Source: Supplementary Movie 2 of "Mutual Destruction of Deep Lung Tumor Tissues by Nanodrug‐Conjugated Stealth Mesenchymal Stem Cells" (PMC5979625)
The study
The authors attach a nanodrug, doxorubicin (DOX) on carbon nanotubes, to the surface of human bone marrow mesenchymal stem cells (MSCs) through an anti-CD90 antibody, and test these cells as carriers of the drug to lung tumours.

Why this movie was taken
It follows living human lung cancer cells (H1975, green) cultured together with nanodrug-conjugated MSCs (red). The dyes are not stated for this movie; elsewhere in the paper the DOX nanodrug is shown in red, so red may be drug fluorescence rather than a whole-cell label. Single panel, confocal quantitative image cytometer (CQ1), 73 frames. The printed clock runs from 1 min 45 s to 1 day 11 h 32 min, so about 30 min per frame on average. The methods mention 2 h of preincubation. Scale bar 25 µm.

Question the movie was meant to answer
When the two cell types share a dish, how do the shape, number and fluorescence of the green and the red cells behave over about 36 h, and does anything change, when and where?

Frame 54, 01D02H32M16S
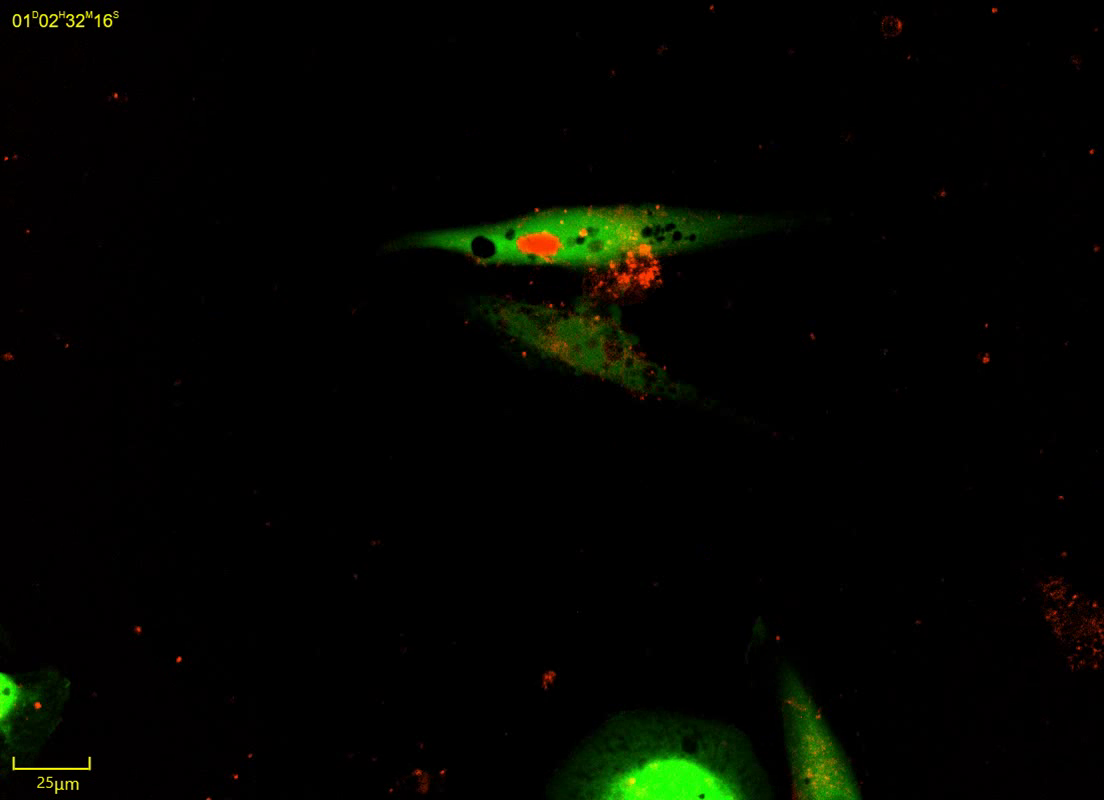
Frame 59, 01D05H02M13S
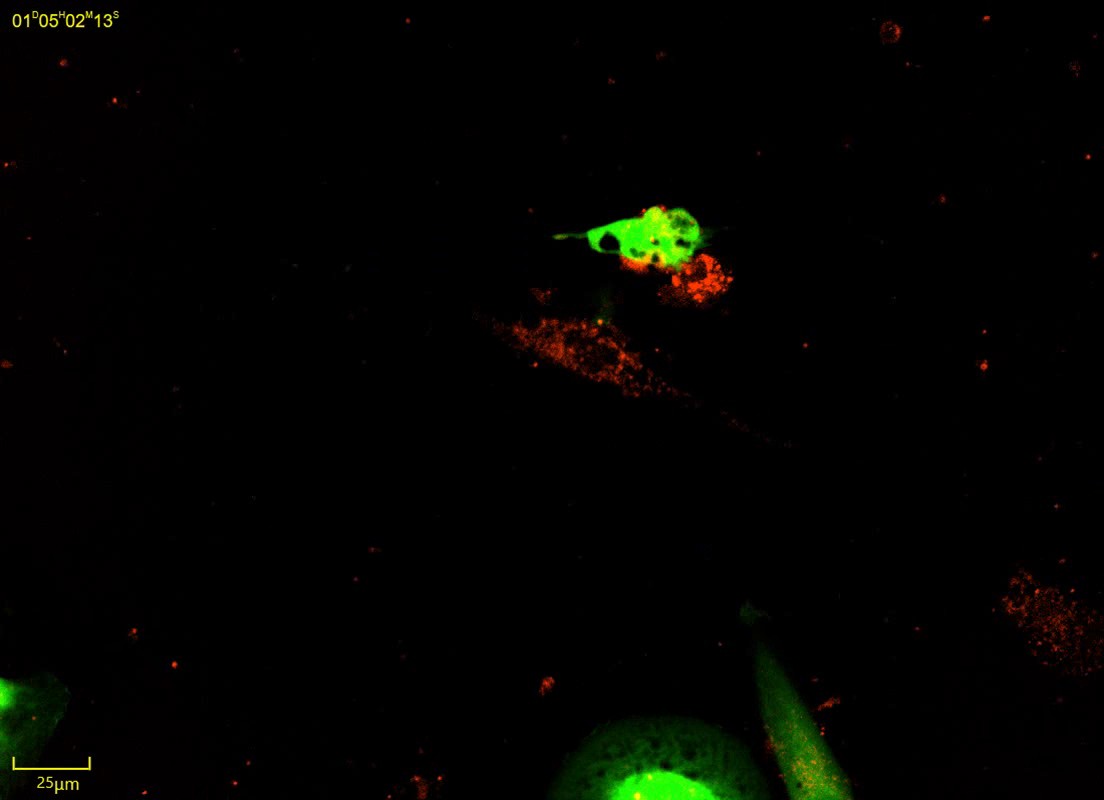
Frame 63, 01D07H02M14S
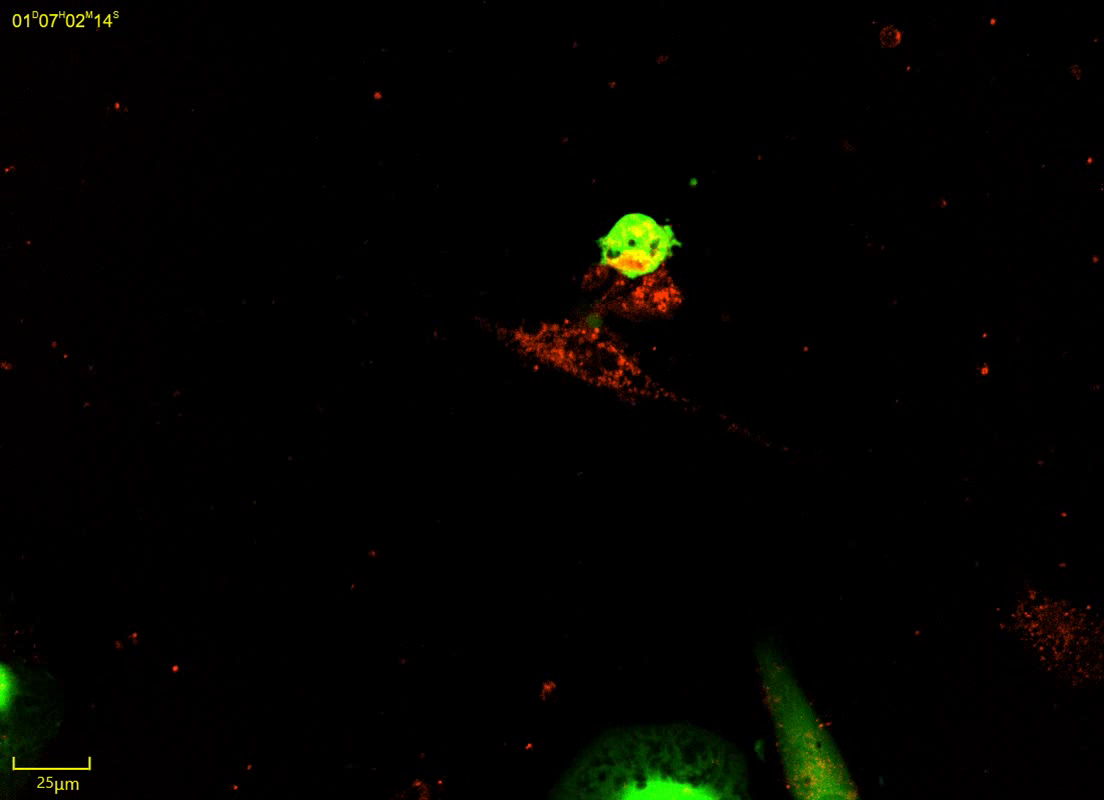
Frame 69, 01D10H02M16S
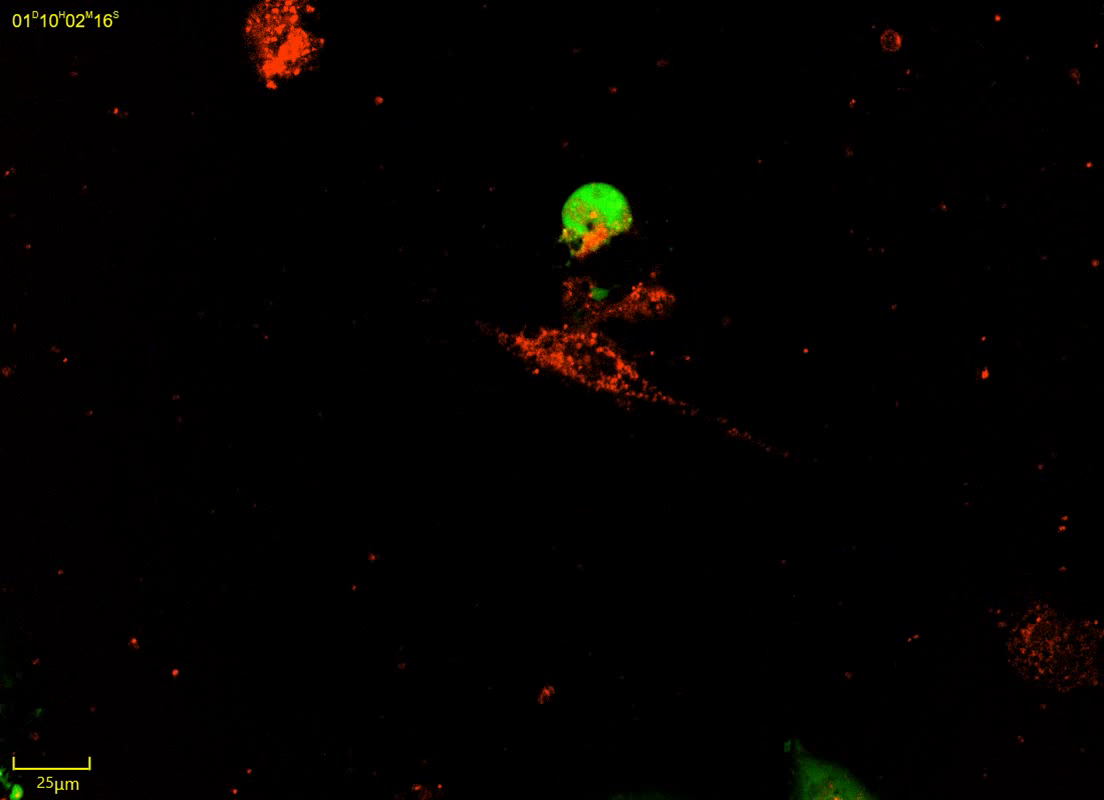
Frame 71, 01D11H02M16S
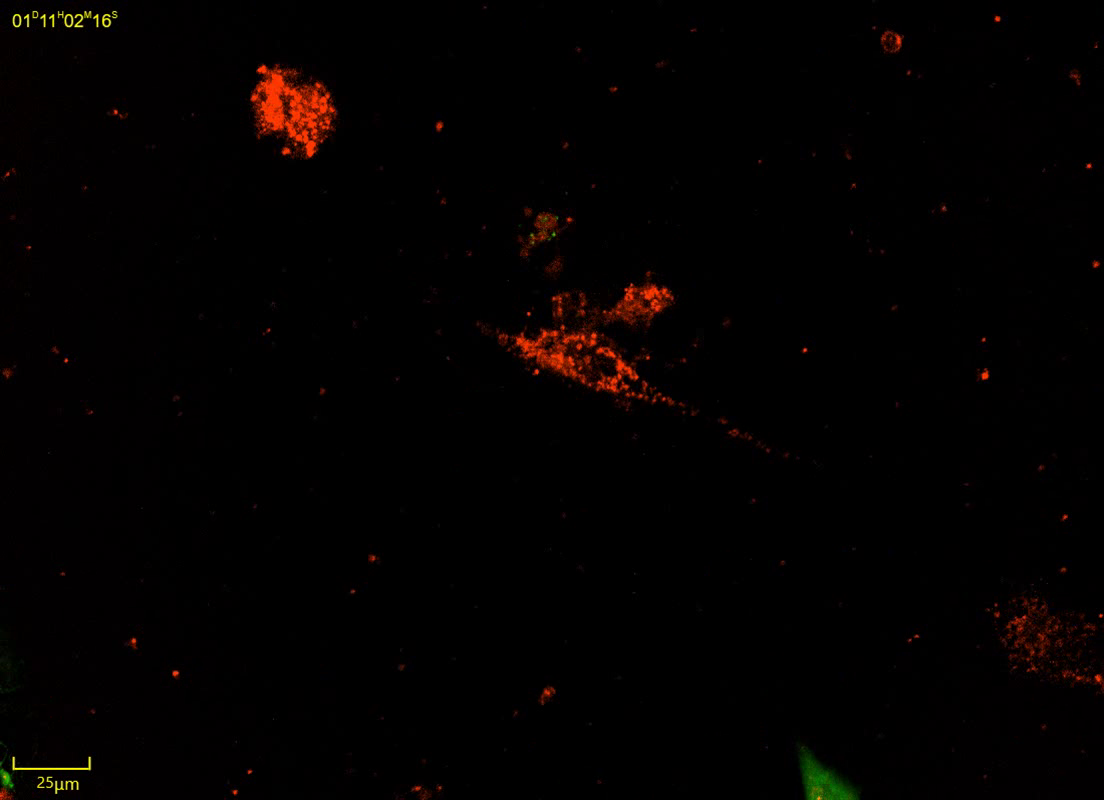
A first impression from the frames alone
A spindle-shaped, drug-positive cell ghost stays fixed and brightens after membrane failure. Seen: after the label is lost, a punctate footprint with a long tail keeps its place and shape for about 9 h, and its drug signal rises, mostly in the first hours. Ordinary apoptosis would round or fragment it. Inference: a permeable corpse could bind shed nanodrug and become a depot. Alternatively, ruptured endosomes could release doxorubicin from quenching on nanotubes, so brightness rises without new drug. Loss of overlying tumour label seems unable to create signal in a separate channel unless display or crosstalk matters.

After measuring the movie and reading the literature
Dead cancer cell's red remnant slowly brightens
After one lung cancer cell suddenly lost its green protein, its flat spindle-shaped remains stayed on the glass and grew about twice as red over nine hours, but most red specks elsewhere in the dish brightened by a similar factor, so nothing special about the dead cell is shown and the cause is untested.

The decisive tests could not be run: nobody can tell from this file what the red signal is chemically, and there are no pre-killed or ruptured-cell controls. The claim kept is narrow. One of one spindle-shaped remnant in this movie stayed on the glass and reddened for nine hours.

The lower H1975 cell's GFP is even through f53, half gone at f54 and nearly absent at f55, without rounding in the half-hourly frames. GFP is soluble, so this is best read as membrane rupture (inference). A flat, punctate red spindle with a tail remains to f72. Its outline holds, but its fine pattern settles only by about f64.

After correcting a drift of about 15 pixels, body red climbs from 30 to 70 and tail red from 3 to 22. The first reader's timing is wrong: the rise is close to a straight line (r2 0.987). GFP crosstalk cannot explain it, because green had gone.

The rest of the field is the important control. Twenty-nine static specks rose by a median 1.8-fold, against 2.0-fold for the corpse body, and had begun before the cell died; 5 of the 25 printed specks fell. Whether the corpse gains more is unsettled: matched on starting brightness it does; matched on mean brightness it gains less in 4 of 6 bins.

In Movie 1, a second, rounded corpse also reddened, 1.43-fold, exactly the median of five specks there. So 2 of 2 corpses brighten, but an excess is seen in at most 1 of 2. Green in that corpse barely moved to f69 while red rose by over 40%, which speaks against focus or gain alone; the last frame of that measure drops, where tracking fails. In Movie 3 one of one followed death left no red remnant, a weak negative.

Slow passive accumulation on dead and adherent matter fits best, at about 45%. Focus or display drift is the main rival and is not excluded. Dequenching is possible, as the authors document quenching, but specks outside cells rise too. A drug depot is not shown.

The paper's Fig. 5a shows a persisting corpse, and Fig. 6c nuclear drug before death; neither treats brightening after rupture. The nearest known result is dye binding to cells with broken membranes (PMC8110618). What is left as new is a red time course in two corpses, of modest interest.

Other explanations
1. Slow focus drift towards the glass, or laser/display drift, alone or as main part (about 30%). For: most glass-level specks brighten, the thin basal tail gains most, and the stage moves about 15 px in the same frames. Against: some specks fall, widths of the brighter tracked specks hold at about 2-3.5 px, the GFP crosstalk ratio is steady, and the Movie 1 green component is nearly flat to f69. Not excluded.
2. Dequenching of drug already inside (about 15%). For: the authors show DOX quenching by MSCs and by nanodrug (Fig. S3f). Against: specks outside the cell rise too, and the rise is near-linear for 9 h with a tail that begins almost dark.
3. Autofluorescence of a decaying corpse (about 7%). Against: its colour (G/R 0.21) equals that of other red debris; 0 of 1 Movie 3 death left a red ghost. Killed drug-free cells at these settings were not imaged.
4. GFP crosstalk or unmasking (about 3%): green is lost before the rise.
Location: the authors plot DOX rising in H1975 nuclei (Fig. 6c); here red is punctate around a dark oval. That is by eye; the oval may be a vacuole, and my fixed box failed to isolate it.

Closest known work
Nearest opened: PMC8110618 (passages). Same: dead cells with broken membranes bind a fluorescent compound through exposed intracellular proteins. Different: cyanine-labelled peptide, no nanotubes, no time course of a single corpse in the passages read. 
PMC5979625 (source, opened): same cells and drug, living H1975 gain nuclear DOX, corpse visible in Fig. 5a; post-rupture brightening not measured. 
PMC8241180 (passages): MSCs carrying DOX conjugates; killing attributed to released drug rather than drug exposed from dead MSCs; tumour corpses not followed in the passages read. 
PMC12384366 (search abstract only): shape changes in doxorubicin apoptosis and ethanol necrosis, no drug signal. 
Left as new: only a measured red time course in two corpses, one spindle and one round. Eight searches of open titles and abstracts found no such time course; that is a limited search.

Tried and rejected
Fixed masks without drift correction gave biased early values and were replaced by a check. A box for MSC debris and one for the dark oval were misplaced and are not used. GFP bleed-through rejected. Pure red-gain change unlikely, as the crosstalk ratio is steady and specks diverge. Drift alignment before about f45 is unreliable, so the early speck trace is not used. My earlier wording that both corpses exceed their surroundings is withdrawn: Movie 1 shows no excess.

